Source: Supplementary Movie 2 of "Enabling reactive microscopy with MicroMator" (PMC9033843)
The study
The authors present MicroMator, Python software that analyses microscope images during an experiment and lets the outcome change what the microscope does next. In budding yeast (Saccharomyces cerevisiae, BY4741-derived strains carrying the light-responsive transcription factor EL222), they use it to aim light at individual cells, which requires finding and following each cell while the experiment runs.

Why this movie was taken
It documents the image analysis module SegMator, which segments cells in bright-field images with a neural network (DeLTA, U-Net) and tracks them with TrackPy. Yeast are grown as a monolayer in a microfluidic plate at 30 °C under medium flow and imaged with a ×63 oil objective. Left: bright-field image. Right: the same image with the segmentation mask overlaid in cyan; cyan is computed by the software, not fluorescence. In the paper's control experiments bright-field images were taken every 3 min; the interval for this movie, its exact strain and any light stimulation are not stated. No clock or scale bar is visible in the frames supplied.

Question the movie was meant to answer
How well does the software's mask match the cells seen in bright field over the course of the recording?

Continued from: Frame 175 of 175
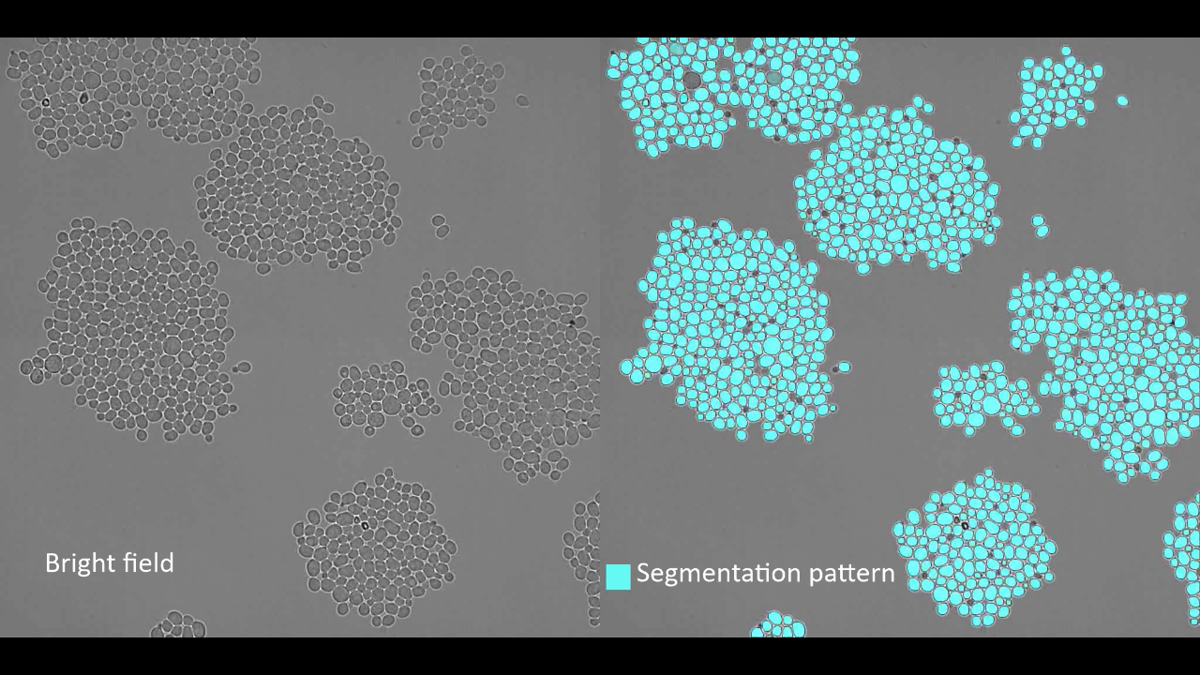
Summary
These budding yeast turn nutrients from flowing medium into buds, in a chamber that keeps relatives in a monolayer. In yeast, Cdk1 starts the cycle, Cdc42 directs secretion to the bud site, and turgor expands the bud. At frame 48 (earlier frames are a title) the families were small and separate. From 48 to 80 they budded out of step with one another, and growing buds pushed relatives into columns and clusters. Some cells detached or shifted abruptly (72-74, 85-86, 123-125), probably as weak links slipped or flow caught them.

The two left-hand families touched around 109-112, and the central pair joined around 120-123. The central pocket closed by 153, the right-hand families met by 164-166, and the upper families connected by 171-175. Total masked area rose about 19-fold and doubled every 30 frames or so throughout, so crowding caused no obvious general arrest. Loose cells arrived, several together at 156, probably by flow; at least three budded.

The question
The movie answers the question partly. The mask matches most cell bodies well and keeps touching cells separate, in sparse families (48, 80) and in packed ones (128, 157, 175). Errors are mostly omissions: new buds usually stay unmasked for a few frames (unmasked at 151, filled by 155), and many small bodies remain unfilled at 175. One large upper-edge cell is never filled, but this is probably not a segmentation failure. Two cells near it keep about 33% and 70% of full strength through every frame, and all three follow their own cells from start to end. The simplest guess is that fill strength follows the label number, counted from zero at the top and saturating after the first few. If so, at least two identities were tracked throughout; for the other cells the full fill hides identity. The mask lies inside the bright rim, so it may underestimate cell area. The movie gives no manual reference or error rate.

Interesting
Supplementary Movie 3 is the same recording with the light-driven mScarletI reporter, so these cells are in the open-loop light experiment.

The left-edge group only about doubled in area by 157. New buds appeared around 66, 103 and 164, each against its large cell; its smaller cells were not clearly seen to bud. Its cells make reporter in Movie 3, so they are alive. An old or damaged mother is a guess: in yeast, daughters of such mothers inherit more damage (PMC7598927). Bud-neck and bud-scar markers would test it.

The lower-central family matched the bottom family in area at 80, but from 48 to 157 it grew about 4-fold against 14-fold. It is also the brightest family in Movie 3 by 157. Slow growth could concentrate the reporter, strong expression could slow growth, or cells could wash away. Comparing lineages with and without light, with outflow imaged, would separate these.

Reporter history hints at where loose cells came from: at the end of this movie's span the pair below the upper-right family is bright, so it probably came from an illuminated family, while the lone cell beside the left block is dim and probably came from unlit cells.

